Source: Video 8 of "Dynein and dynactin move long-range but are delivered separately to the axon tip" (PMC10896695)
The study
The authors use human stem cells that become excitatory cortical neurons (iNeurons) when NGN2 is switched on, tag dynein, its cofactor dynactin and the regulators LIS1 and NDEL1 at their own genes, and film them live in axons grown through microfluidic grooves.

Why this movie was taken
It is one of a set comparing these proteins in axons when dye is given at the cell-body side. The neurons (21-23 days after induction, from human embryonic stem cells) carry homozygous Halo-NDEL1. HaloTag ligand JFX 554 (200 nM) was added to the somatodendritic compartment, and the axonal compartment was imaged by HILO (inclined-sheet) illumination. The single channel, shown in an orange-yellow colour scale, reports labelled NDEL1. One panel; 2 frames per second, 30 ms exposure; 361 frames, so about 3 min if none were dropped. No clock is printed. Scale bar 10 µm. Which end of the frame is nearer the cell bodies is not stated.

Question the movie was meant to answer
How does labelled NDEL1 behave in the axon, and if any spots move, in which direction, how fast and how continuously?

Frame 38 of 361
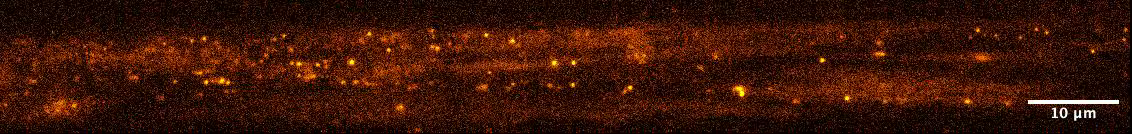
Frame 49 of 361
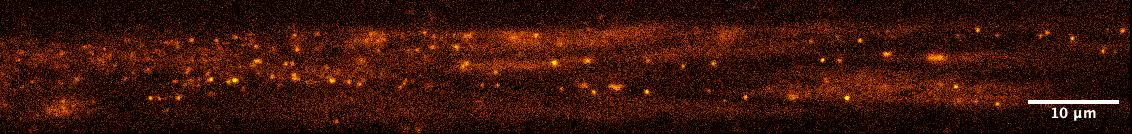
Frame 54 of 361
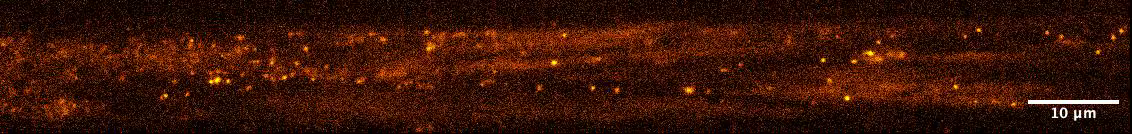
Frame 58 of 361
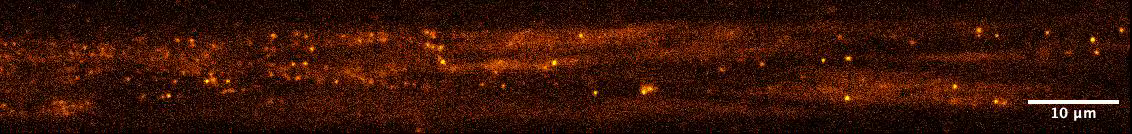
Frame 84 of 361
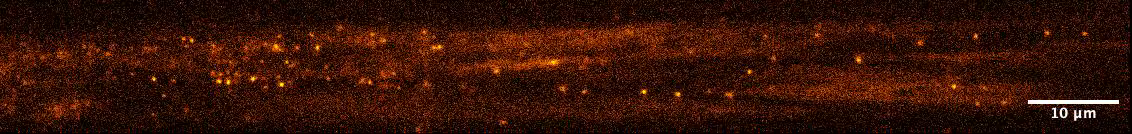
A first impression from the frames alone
NDEL1 travels tens of micrometres and resumes in the same direction after pauses. Frames, as tracked in the notes: runs of about 14 to 37 µm at mostly 1.0-1.6 µm/s, with 1-4 s pauses and no clear reversal. Established: NDEL1 and its relative NDE1 are usually considered activators acting early on dynein, and they can compete with dynactin. Inference: long co-transport means NDEL1 stays with moving cargo or a motor complex; if the scale-bar end is distal, it may travel as kinesin's passenger, perhaps with inactive dynein. Resuming the same way suggests that the motor or track attachment survives the pause.

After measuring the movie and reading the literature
NDEL1 travels outward along axons, sometimes pausing
Glowing NDEL1 spots glide tens of micrometres toward the far end of the axon, as the source paper already reports and plots from this same movie, but only 3 of 20 automatically scored pauses were followed by more movement the same way.

NDEL1 helps switch on dynein, the motor that hauls cargo from axon tip to cell body. The first reader saw labelled NDEL1 travelling tens of micrometres toward the scale-bar end, pausing, then resuming the same way. The travelling is real; the resuming is weakly supported.

What cannot be tested here comes first: no motor was blocked and no cargo or dynein was co-imaged, so the driver and the passenger are inferred.

An automatic linker with no preferred direction found 37 rightward against 4 leftward tracks of at least 5 µm, and 11 against 0 of at least 10 µm; three shuffled copies gave at most 2 and 0. Drift is negligible. Of nine paths that I seeded by eye, seven both exceeded 10 µm and beat six shuffles; one did no better than shuffle and one barely moved. The longest seeded run is 35 µm in 32.5 s, but the longest automatic track is 25.5 µm, so the greater length depends on joining pieces through pauses in a crowded stretch. Speeds of the seeded runs above 10 µm were 0.94-1.75 µm/s.

After 20 scored pauses following rightward motion, 3 spots resumed rightward, none turned back and 17 did not go on within their tracks. Some of those are lost tracks, some may be real stops. A spot at the right edge visibly reverses after frame 335, so 'no clear reversal' fits only the chosen runs.

The retrograde NDEL1 movie leans the other way, weakly: 13 left against 5 right of at least 3 µm. The method is therefore not built to favour right.

The source paper settles direction and novelty. Its Fig. 5A NDEL1 kymograph is recognisably this movie, with rightward marked anterograde. It reports 1.47 µm/s and 20% pausing, uses only tracks above 10 µm, and plots pause time and instantaneous velocity. Figs 4 and S3 show the retrograde counterpart, the knock-in and a dynein tracking example.

Kinesin-driven passage is very likely, from direction and speed, as the authors also infer. Riding with inactive dynein fits poorly for most spots, since dynein and LIS1 move at about 3.5 µm/s. Survival of the attachment through a pause is untested; reviewers raised exchange between bouts for dynein. The nearest other paper opened, PMC4893161, shows kinesin-1 carrying dynein, not NDEL1, outward.

A caveat on time: the 30 s bar of Fig. 5A implies about 3 rather than 2 frames per second. It may simply be wrong; if not, speeds rise by half. Nothing beyond the paper is established, so interest is low.

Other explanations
1) Linking different spots. For: crowding, both-way hits early, one seeded path no better than shuffle, no automatic track of 35 µm. Against: 11 v 0 tracks >=10 µm and none in three shuffles. About 0.05 for the runs as a group; about 0.3 for the 35 µm run being one spot throughout (that is, being wrong).
2) Diffusion or flow. Against: strong one-way bias beside static spots, opposite bias in V6. <0.02.
3) Stage drift: <=0.05 px. <0.01.
4) Plus-end tracking: ~0.1 µm/s as cited by the paper. <0.02.
5) Pauses that end by motor exchange or new attachment. Not separable from surviving attachment with one colour at 2 fps.
6) Most pauses are terminal stops or arrivals at static sites: fits 17 of 20 scored pauses without resumption, but track loss gives the same count.

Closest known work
PMC10896695 (source, opened): same movie, same finding, 86 tracks; left over is only an explicit count of what follows a pause, here 3 of 20 resuming. PMC4893161 (Twelvetrees 2016, opened at passages): nearest other paper; kinesin-1 carries dynein outward in axons; net slow transport, dynein not NDEL1. PMC9025594 (opened at passages): LIS1/NDEL1 depletion alters mitochondrial traffic; the passages read do not film NDEL1. PMC9041303 (review, opened at passages): NDE1/NDEL1 roles in dynein transport. Not opened: Yamada 2008 (LIS1/NDEL1 in plus-end-directed dynein transport, as described in the source); PMC10632352 and PMC10248797 (search openings only; NDE1/NDEL1 in dynein complex assembly in vitro).

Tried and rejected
First shuffle test gave NaN and was discarded, repeated with a noise floor. Straight-line direction score favoured right in four lanes; lane y 72-90 was near equal and the single highest leftward score beat the rightward in lane y 48-60. Seeded paths alone rejected as evidence of direction, since all seeds were rightward; replaced by the unseeded linker. D2 rejected as a run, G too. 'No reversal' rejected for the whole movie. Common resumption after pauses not supported. Searches found no other direct report of anterograde NDEL1 runs in axons; not exhaustive.

